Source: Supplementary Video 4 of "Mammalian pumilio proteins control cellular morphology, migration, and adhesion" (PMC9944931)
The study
The authors use human T-REx-293 cells (a HEK293 line) in which both Pumilio genes, PUM1 and PUM2, are knocked out. Pumilio proteins bind the 3' UTR of target mRNAs and control their translation and stability. The authors compare wild-type cells, double knockout cells and knockout cells given back one protein, testing growth, shape, migration and adhesion.

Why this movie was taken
It is one of a set of five time-lapses of ordinary culture: wild type, double knockout, and double knockout stably expressing GFP (control), PUM1 or PUM2. This one shows double knockout cells stably expressing PUM1, a puromycin-selected population. Cells were plated in a 6-well plate 24 h before imaging. Single-panel phase contrast (Biostation CT), with no fluorescent marker; grey levels do not report any protein. Frames are 15 min apart over 72 h (288 frames). No clock or scale bar is visible in the frames shown; the scale is not known.

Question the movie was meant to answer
When PUM1 is put back into cells lacking both Pumilio proteins, how do the cells move, behave on meeting other cells, and occupy the dish surface as they grow?

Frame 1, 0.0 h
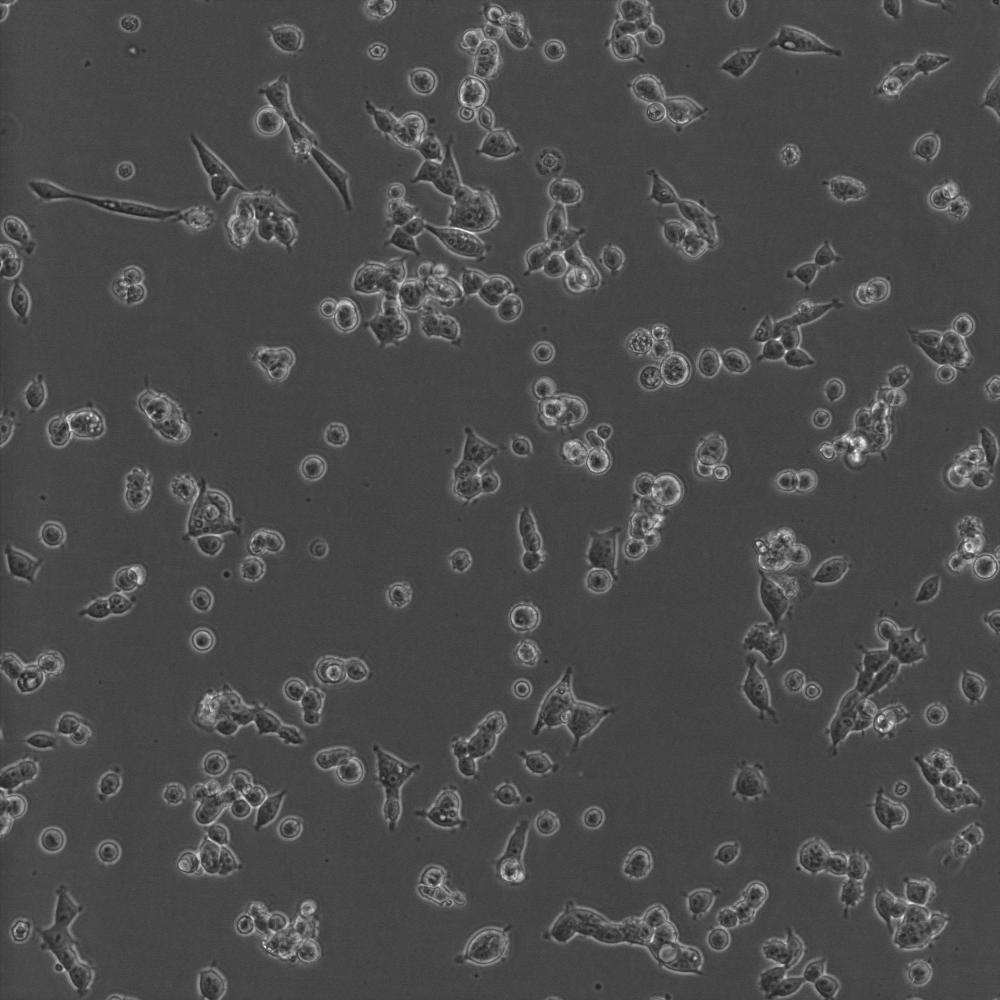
These are human embryonic kidney-derived 293 cells lacking both Pumilio genes and stably expressing PUM1 again. Pumilio proteins bind a short motif (UGUANAUA) in 3' UTRs and, as other work shows, recruit deadenylases that repress or destabilise target mRNAs. PUM1 would therefore act on shape and movement indirectly, by setting levels of proteins such as those for adhesion, cytoskeleton or cell cycle. 293 cells normally anchor through integrins, crawl by actin protrusion, adhere to neighbours through cadherins and grow as patches. The movie asks how they do this with PUM1 as the only Pumilio; attributing a behaviour to PUM1 requires the companion movies.

A day after plating, the population is sparse and incompletely spread. Many cells remain round with bright phase halos, meaning they are tall and weakly flattened; some may be mitotic, and the granular, ragged ones are probably dying. Others have gripped the dish, becoming spindle-shaped or angular with pointed processes, and one is stretched into a very long bipolar form. Many cells already sit in pairs, chains or small clumps, some piled up, whether through division, adhesion after meeting or incomplete dissociation at plating. Most of the dish surface is free, so space should not yet limit migration or growth.

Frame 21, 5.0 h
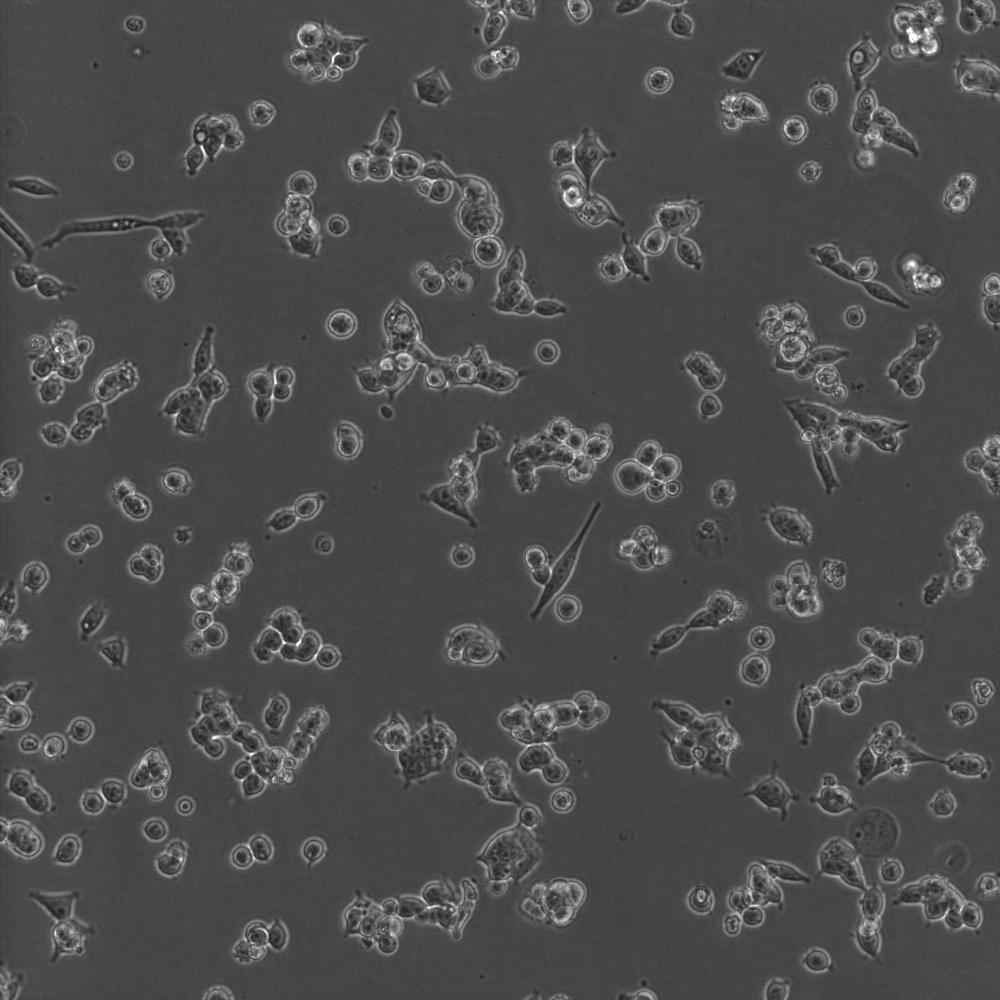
PUM1-expressing cells are moving and regrouping within hours while gaining little ground overall. Single cells and small groups meet, hold together, then rearrange or part. On the right, a rounded group and an angular clump had joined within the first hour, then shifted into a curved chain. Just below it, a piled-up clump opened into a branched chain by about 3 h. By 5 h it had separated, leaving a spread, pointed group and a smaller one beside it. Contact here is therefore reversible, probably because cadherin adhesions remodel under actomyosin pull and crawling at the edges.

Near the centre, a broad, angular cell became triangular, then a thin bipolar spindle from about 2 h, with protrusion probably confined to two opposite ends. It stayed close to its place, so elongation did not mean rapid travel. Many cells remain round and free surface is still plentiful, showing that spreading is still weak. A faint granular remnant is probably a dying cell; a pale, swollen disc seen only at 5 h is probably a dead cell drifting past in the medium.

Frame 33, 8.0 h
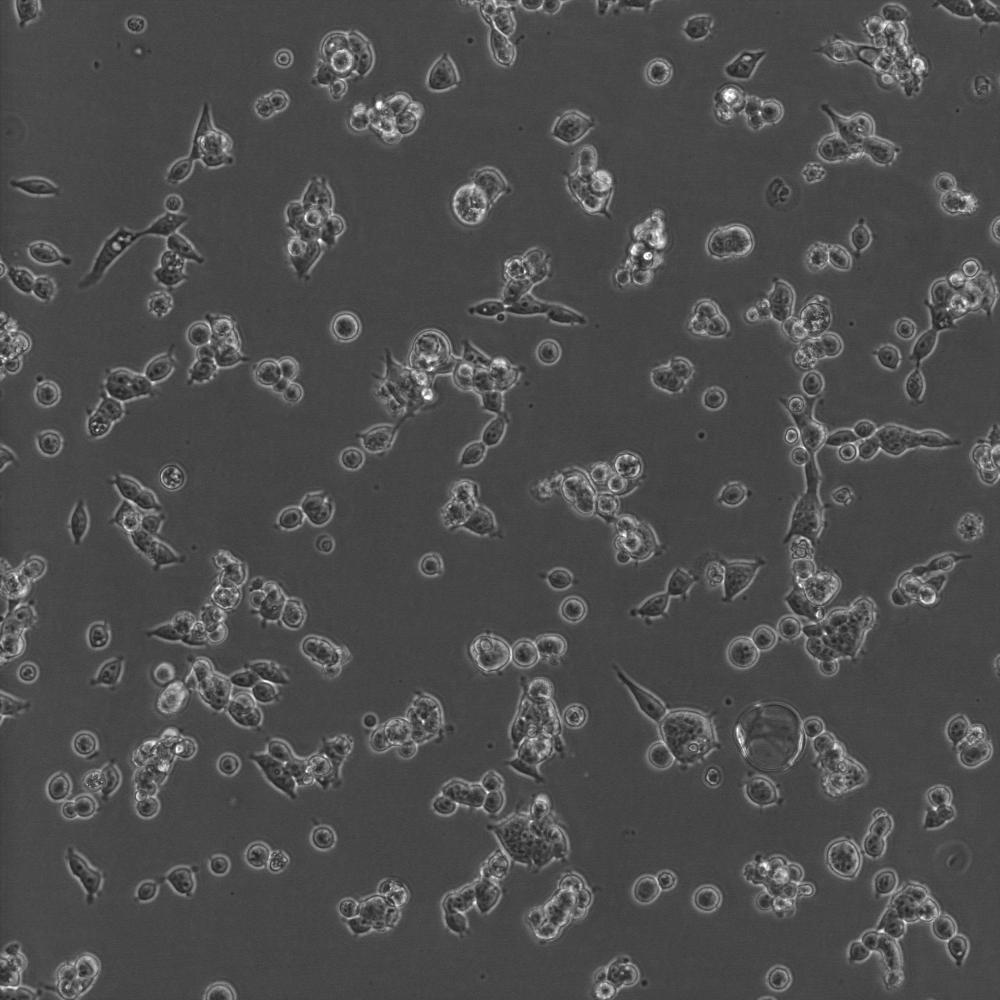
PUM1-expressing cells keep remodelling their contacts, and linked cells now build longer strings while single cells shorten. In the spread group at right, one cell extends a process away from its neighbours. By about 7 h its tip nears a small cluster, and by 8 h a narrow string of cells reaches that cluster, with a side chain still attached. Protrusion followed by cell-cell adhesion under tension probably makes this shape. Not every link lasts. Two groups above centre joined by 5.5 h; the upper chain parted from the large oval cell at the join by 6.5 h, and the oval cell left the lower group by about 7.5 h. Lower down, a compact cluster and its spindle-shaped neighbour stay attached from 5.5 to 8 h.

Elongation is reversible too. The thin central spindle collapses within about 15 min after 5.5 h, soon after rounded neighbours touch it, probably by losing grip at its far end and contracting. The long bipolar cell at left shortens after 6.5 h and turns. Many cells remain round and open surface remains, so regrouping is outpacing any visible gain in coverage.

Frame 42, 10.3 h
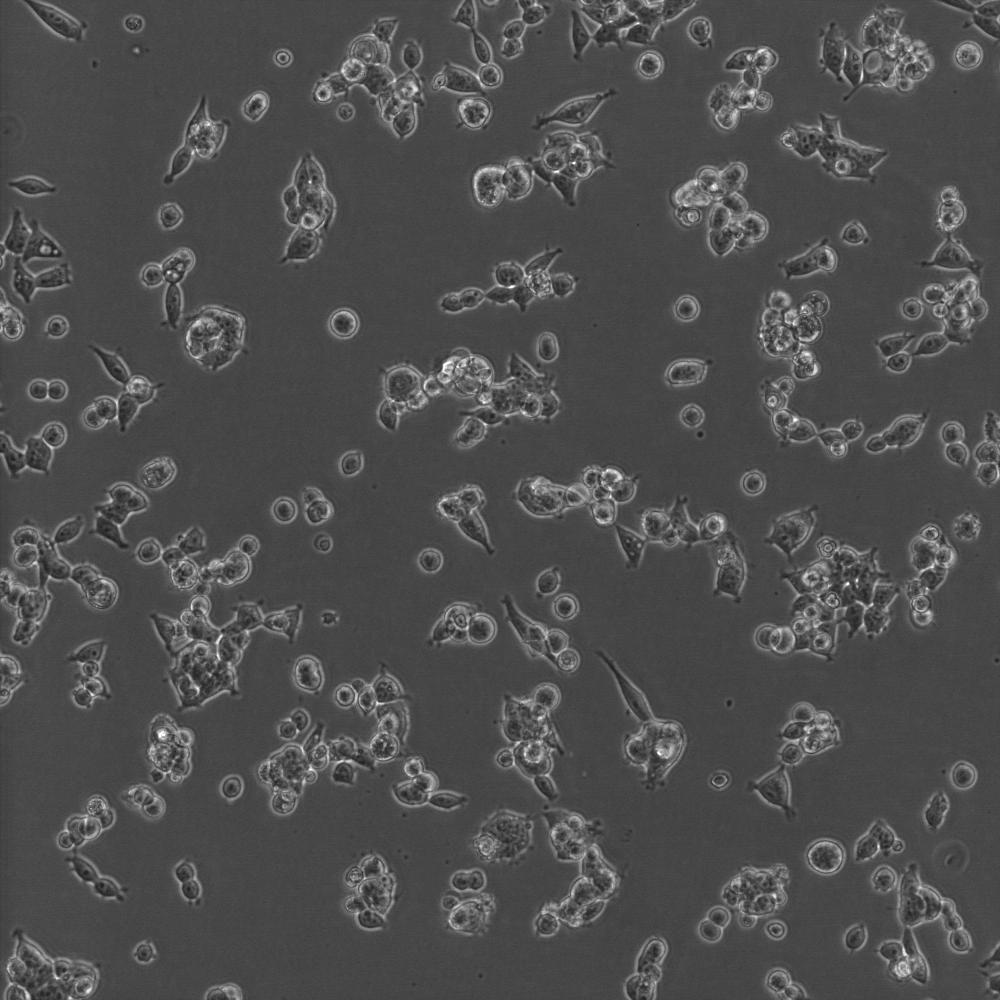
PUM1-expressing cells are now gathering scattered strings and clumps into larger groups, and some of these then flatten. The long string at right breaks near 9 h. Its lower cells appear to be drawn into the cluster below, which by 10.3 h is a broad patch with angular, gripping edges, while the upper cells remain as a curved chain. At left, two neighbouring clumps merge by about 9 h, then extend pointed margins. Cell-cell adhesion with actomyosin contraction would pull the cells together, and integrin-anchored protrusion would spread the rim.

Above centre, a piled clump opens into a chain and links to an oval cell pair by 8.8 h. The chain then bends and folds into a compact group by 10.3 h, so strings can be transient intermediates. The compact cluster in the lower half keeps its spindle-shaped partner, which stretches outward while the cluster draws in its edges. Open surface remains extensive, so aggregation still outpaces colonisation.

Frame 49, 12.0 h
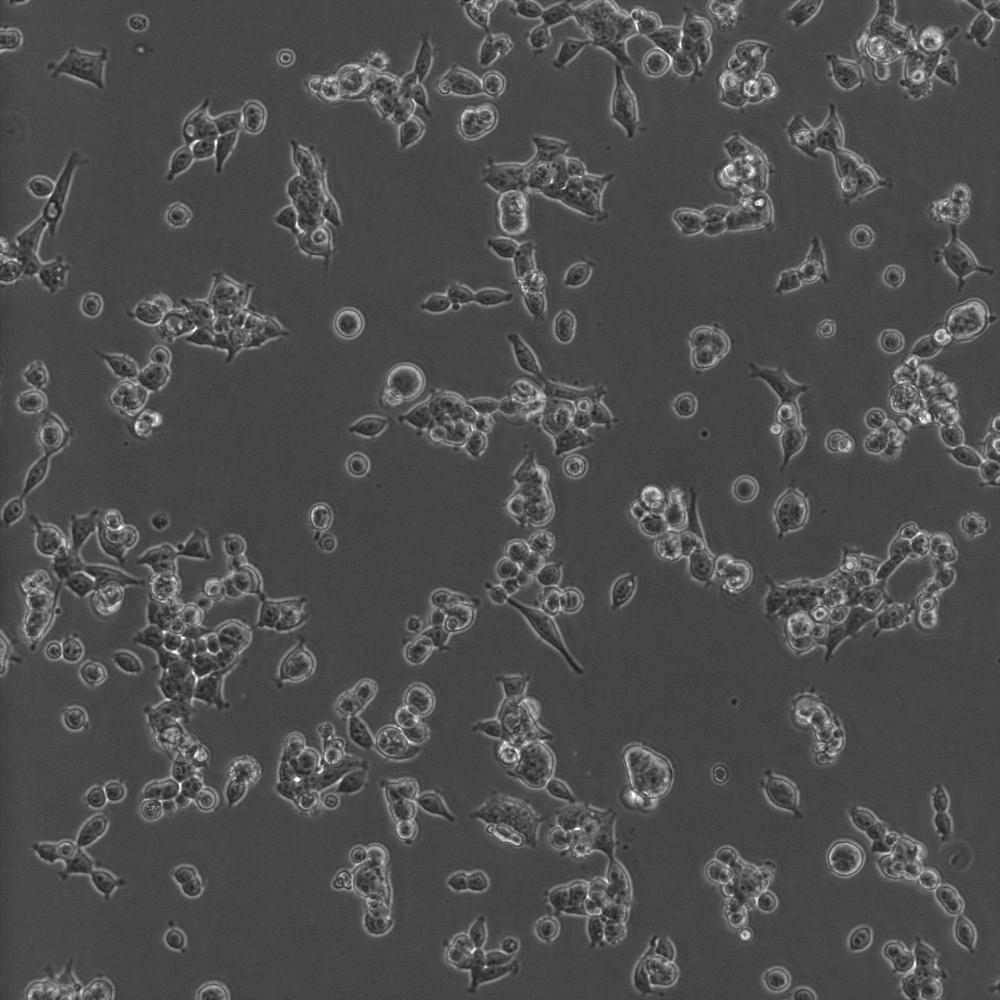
PUM1-expressing cells keep consolidating, and their patches now capture neighbouring groups. At right, the broad patch joins the adjacent chain by 11.5 h. By 12 h the linked cells enclose bare surface in a ring, probably because adhesion and tension hold the string together faster than its cells spread inward. At left, the spread group links with clumps above and below into one long aggregate. Above it, a rounded mass meets a short chain by 11 h, then flattens into an angular patch, again fusing before spreading.

A piled clump at upper right leaves its spot between 11.3 and 11.5 h and lies against the neighbouring group by 12 h, while gripping cells stay behind as a short chain. So large a shift in one 15 min step suggests that the clump broke from its anchored cells and was pulled or floated across, not that it crawled.

Even a durable contact can end: the compact cluster's spindle-shaped partner shortens toward it by 11.3 h and is gone by 11.5 h, as the cluster becomes rounder and taller. The partner most likely retracted onto the cluster. Much of the dish remains uncolonised.

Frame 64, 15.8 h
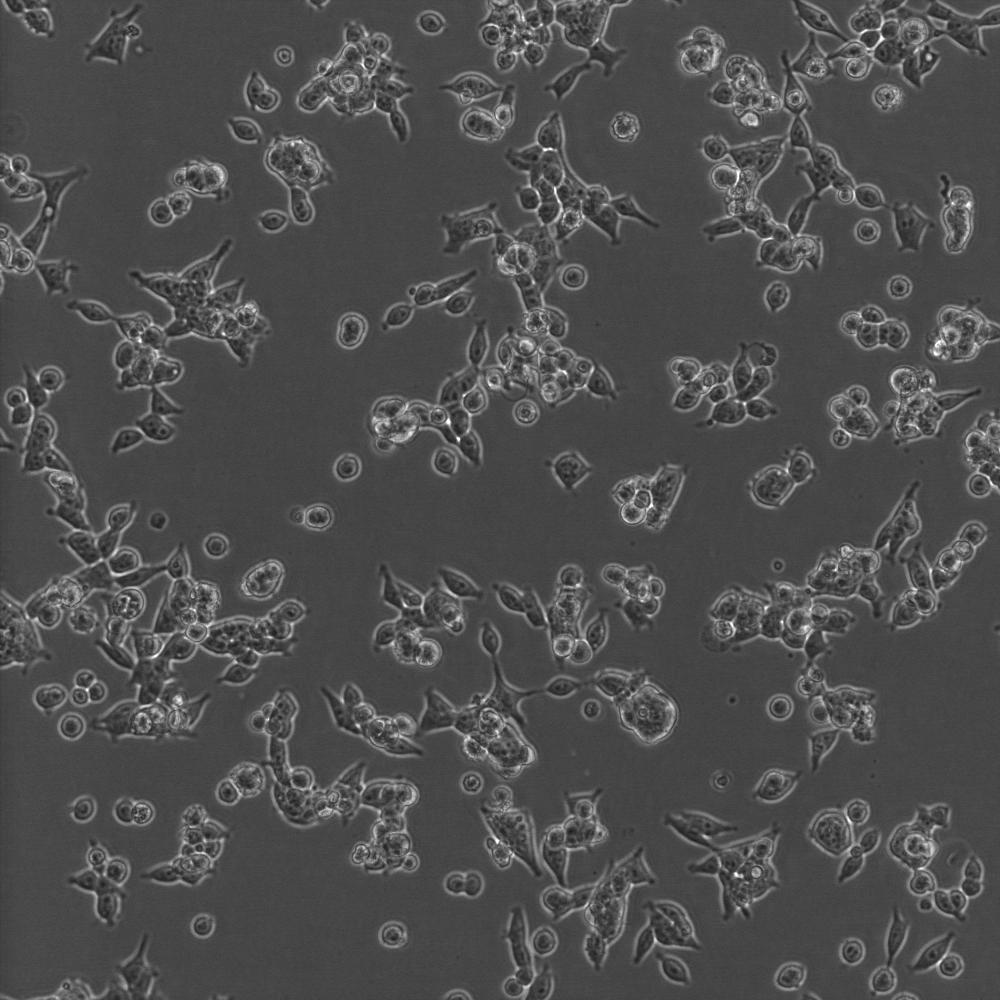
PUM1-expressing cells are now wiring neighbouring groups into branched networks, although links still break. Two groups at upper right, separate at 12 h, become a loop around bare surface by 15.8 h, and the upper-central groups fuse into one long aggregate. At left, a peripheral chain joins the large aggregate below it. The earlier ring at right was transient: its wall has broken by 13.3 h, then the patch stretches and leaves a separate chain.

Below centre, one group sends out long, thin processes from about 14 h, and by 15.8 h a thin process and spindle-shaped cells bridge it to a rounded mass. Actin protrusion followed by adhesion under tension probably builds this. One of these bridging cells had been a free spindle. It rounds up by 14.6 h, stays round until about 15.3 h, and respreads against the rounded mass by 15.6 h. It respreads as a single cell with no second daughter seen, so brief loss of grip fits better than division. A piled chain above splits into two clumps, so cohesion remains reversible and much surface stays bare.

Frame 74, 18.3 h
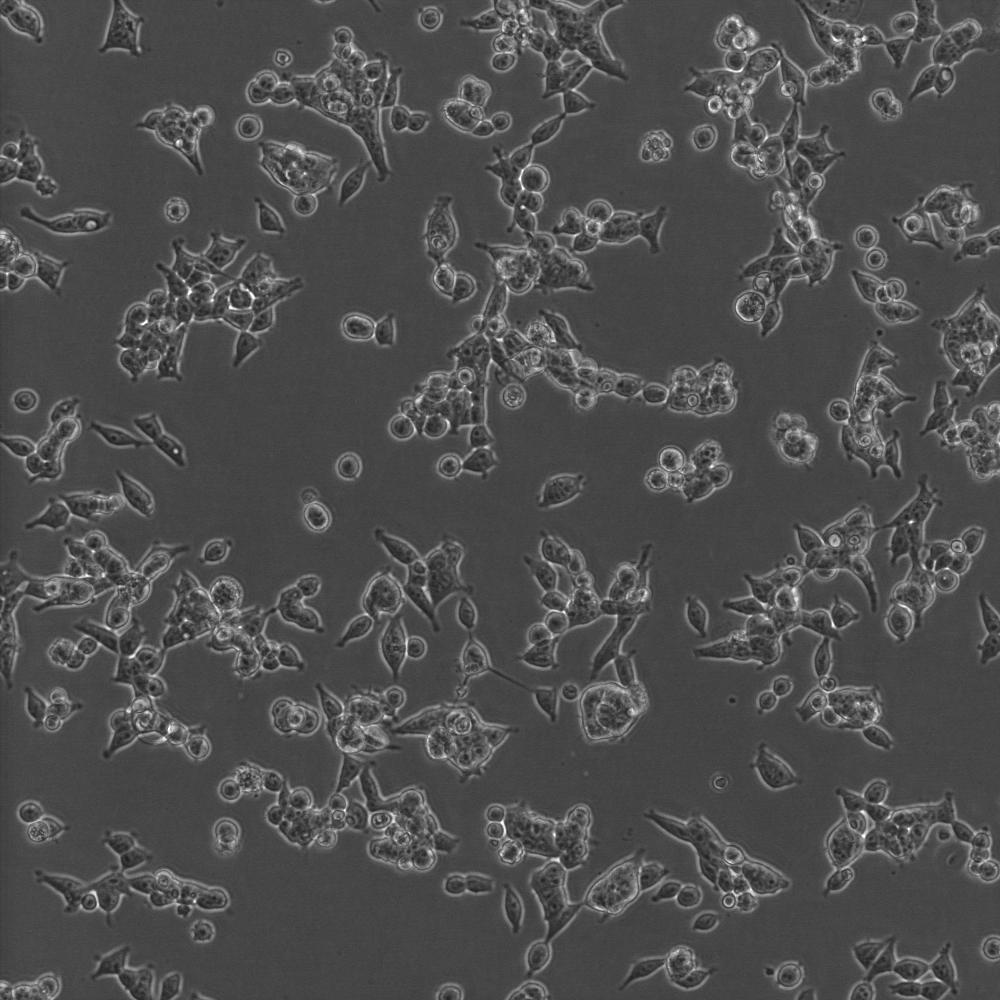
PUM1-expressing cells keep trading loose links for compact patches, then flattening those patches. The upper-right loop has closed by 16.3 h, leaving a narrow column of cells; adhesion and actomyosin tension probably zipped its sides together. At left, the large spread group and its clump contract together by about 17.1 h and shed the spindle-shaped cells of their tail. They re-spread with pointed edges by 18.3 h, as do a piled group and a rounded mass at upper left.

Reach and capture also continues. A chain led by spindle-shaped cells advances from the central network from about 17.6 h and joins a compacted clump by 18.3 h. At right, two clumps fuse by 16.3 h and elongate; a thin side link to neighbouring cells, visible at 17.8 h, is gone by 18.3 h. The peripheral chain at left has also separated from its aggregate.

A pale, swollen, granular disc right of centre is present only at 17.8 h, so it is probably a dead cell drifting past in the medium. Much surface remains bare.

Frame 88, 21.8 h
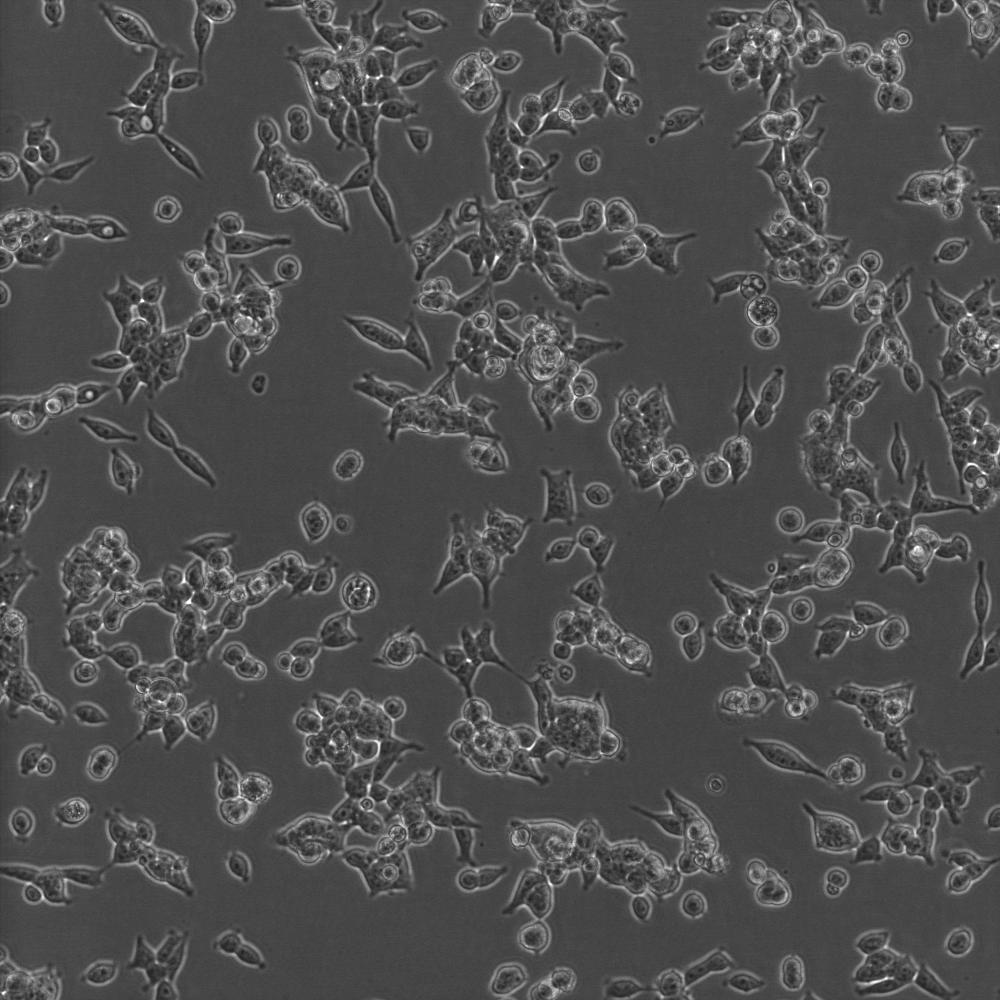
PUM1-expressing cells are exchanging partners while their patches keep flattening. The chain that reached the compact clump by 18.3 h has let go by 18.8 h; that clump instead fuses with the group below it by 19.6 h. The merged group stretches into a chain by 21.3 h, then separates into a spread patch and a smaller set of cells. Cadherin contacts probably hold only while actomyosin pull and crawling do not exceed their strength.

To its right, a rounded clump touches a spread group by 20.1 h and has flattened into it by 21.8 h, again capture before integrin-based spreading. This patch now links chains above and below it into a long, irregular column. Below centre, a clump splits from its group at 20.1 h but has rejoined by 21.3 h, while the neighbouring rounded mass flattens and connects by thin processes around bare surface.

One solitary cell changes from a spindle to a four-cornered form with little travel. This flattening begins to pay in surface: cells and their halos fill about half of the field by 21.8 h, up from about 44% at 18.3 h, although broad bare areas remain.

